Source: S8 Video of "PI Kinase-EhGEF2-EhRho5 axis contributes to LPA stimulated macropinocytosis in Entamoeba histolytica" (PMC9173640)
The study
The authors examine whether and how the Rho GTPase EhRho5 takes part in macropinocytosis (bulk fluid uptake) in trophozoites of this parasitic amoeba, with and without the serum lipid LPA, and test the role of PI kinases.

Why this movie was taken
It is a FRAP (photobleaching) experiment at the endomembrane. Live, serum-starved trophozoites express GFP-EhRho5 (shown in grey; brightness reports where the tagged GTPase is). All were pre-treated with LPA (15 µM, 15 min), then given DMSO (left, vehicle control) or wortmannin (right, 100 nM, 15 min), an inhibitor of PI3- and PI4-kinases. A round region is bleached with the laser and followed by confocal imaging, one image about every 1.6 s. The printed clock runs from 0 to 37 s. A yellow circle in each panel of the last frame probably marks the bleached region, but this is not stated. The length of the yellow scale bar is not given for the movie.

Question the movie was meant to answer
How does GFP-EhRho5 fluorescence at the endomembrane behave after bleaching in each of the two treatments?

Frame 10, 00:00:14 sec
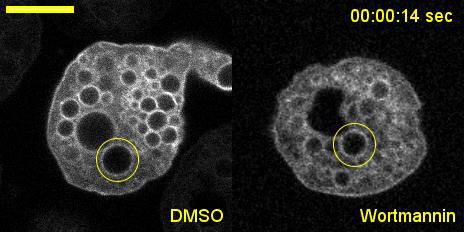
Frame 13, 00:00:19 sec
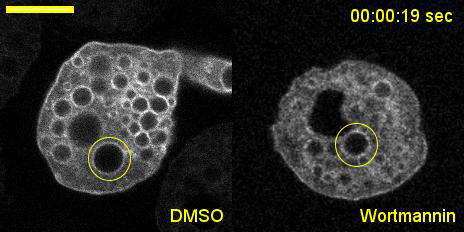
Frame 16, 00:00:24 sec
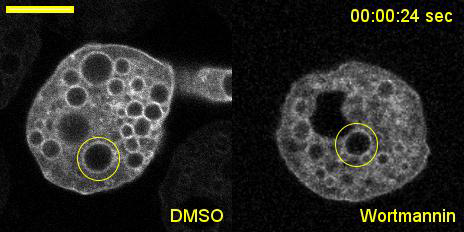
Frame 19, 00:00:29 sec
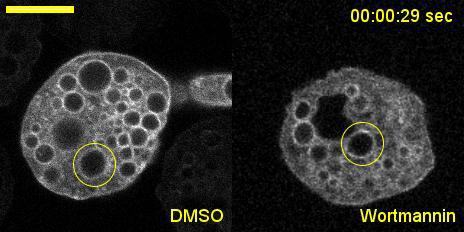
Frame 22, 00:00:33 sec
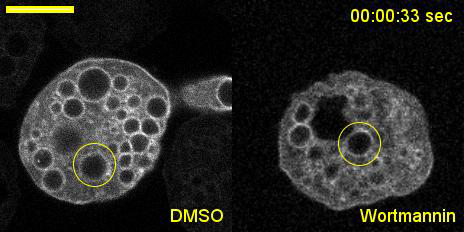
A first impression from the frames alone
A lobe whose open neck becomes crossed by an EhRho5 rim is then drawn back toward the main body with its vacuole. Seen: cytoplasmic haze runs through an open neck until about 14 s. An EhRho5-positive rim crosses the neck from about 16-19 s while a dim blurred band still spans the gap. The lobe reappears tapered at 33-35 s, and by 37 s it is a short closed body with one rimmed vacuole, lying closer to the main cell. Inference: a trailing fragment is retracting through a bridge outside the focal plane. Alternatives are failed division with the halves drawing together, incomplete cytofission, or a separate touching cell. None of this is part of the FRAP question.

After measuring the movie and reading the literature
Amoeba's trailing lobe loses, then regains contact in-slice
In one amoeba, a trailing side lobe appears to be cut off by membrane in a single optical slice and then comes back against the cell, most likely because a still-open neck left the plane of focus while an ordinary lobe was pulled in, although the neck itself was never seen in focus.

What cannot be tested comes first. This is one event in one cell, in a single optical slice. There is no volume, nuclear stain or usable exchange measurement, so an open bridge is inferred, not seen.

What is seen is clear. The control amoeba crawls left, its left edge advancing 43 pixels, about 6 micrometres, in 37 s, and drags a vacuole-bearing lobe on its right. Until 16 s lobe and cell share one open neck. At 17-19 s the bright cell outline closes across it and a gap opens, widening to about 3 micrometres. In the last three frames the gap narrows from about 2.2 to 0.4 micrometres. The reader described this correctly, except that the end facing the cell is tapered and blurred, not closed by a clear rim.

The lobe was probably never cut off. The gap always holds a blurred band well above background. The lobe blurs at frames 20-21 and sharpens again while the main cell stays sharp, so the lobe itself changes height. Its cytosol matches the main cell and not the two dim neighbours measured. The rim is then most simply the ordinary plasma membrane, seen where the neck lies outside the slice.

Three events in two other movies look separate and later joined. The best is measured: in S7 a neighbour's seemingly detached lobe is joined over seven frames by a cytoplasm-filled neck entering the slice. Another S7 bud and one S4 body are by eye. In S5 one cell expressing GFP alone carries a lobe on an in-plane neck, so that shape does not need tagged EhRho5.

Some results point the other way. After the bleach the main cell dimmed and the lobe did not, which does not favour fast exchange; distance and clipping leave it undecided. The haze could partly be out-of-focus light from the bodies on either side. A small body in S3 and one in S4 show no connection, so true fragments may exist. Abortive division also remains possible: in PMC2659751, 8 of 40 divisions ended with the bridge contracting and the halves fusing.

Retracting rear structures are already described in this parasite (PMC6117912; PMC3071361). The source paper shows the attached lobe in Fig 4E and does not discuss it in the passages read; S4 Fig and S2 Table were not opened. The cause of the return is untested. What remains is a caution: in one slice, an apparently separate fragment need not be separate.

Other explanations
1. Abortive cytokinesis or cytofission, halves drawing together (about 12%). For: PMC2659751 reports contracted, refused bridges in 8 of 40 division events. Against: small lobe, brief event, no nucleus recognised. Needs a nuclear stain, cannot be run. Overlaps in appearance with the main explanation.

2. True pinching-off, fragment then touching again (about 5%). For: sharp rim across the neck; lobe keeps its brightness after the bleach; isolated body in S3. Against: haze throughout, tapered near end, return along the old neck axis. Needs a volume, cannot be run.

3. Separate touching cell (about 2%). Against: continuous cytoplasm in frames 1-11, matching brightness.

4. EhRho5 recruited to build a septum (about 1%). Against: the rim continues the ordinary plasma-membrane outline. No untagged membrane marker to test it.

5. Focus drift of the whole field, repeated frames or splice: rejected.

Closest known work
Nearest, opened: PMC2659751. E. histolytica parts joined by a thin bridge; 8 of 40 events contracted and refused. Same: bridged parts drawn together. Differs: division setting, no Rho marker, no optical-slice view.

PMC6117912 (opened): large retractile rear uropods, fast pseudopods and blebs, speed near 1 um/s. Same: retracting rear structure, similar speed. Differs: inducing substrates.

PMC3071361 (opened): retracting uropods, which can be discarded. Differs: ligand capping, membrane folds.

PMC9173640 (source, opened): EhRho5 at plasma membrane and endomembranes; lobe visible in Fig 4E without comment.

PMC11302856 and PMC7407079: search listing only, not opened.

Left as new: only that one slice can make an attached lobe look severed; a practical caution, no new biology.

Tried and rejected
Bleach loss as a test of exchange, result against or neutral: mid-cell cytosol falls 152 to about 84-107 and upper left 130 to about 105, while the lobe stays about 103-113 to frame 16 and drops only as it defocuses. The lobe is clipped, far from the bleach and changes focus, so neither exchange nor its absence is shown.

Gap minima from a check's search in some frames (for example 24) fell outside the gap; gap numbers are from a check, whose rim position is also wrong in frame 13 (x=150) though its gap is in the right place.

S3 closed body rises into focus alone, connection undecidable. S4: lower-left body separate in frames 70-76, joined at 79, by eye; a brighter body at frames 88-90 stays separate to the end.

2 wortmannin cells (S7, S8) show no such lobe; too few for a drug effect. Bridge height and a lobe nucleus: not measurable.

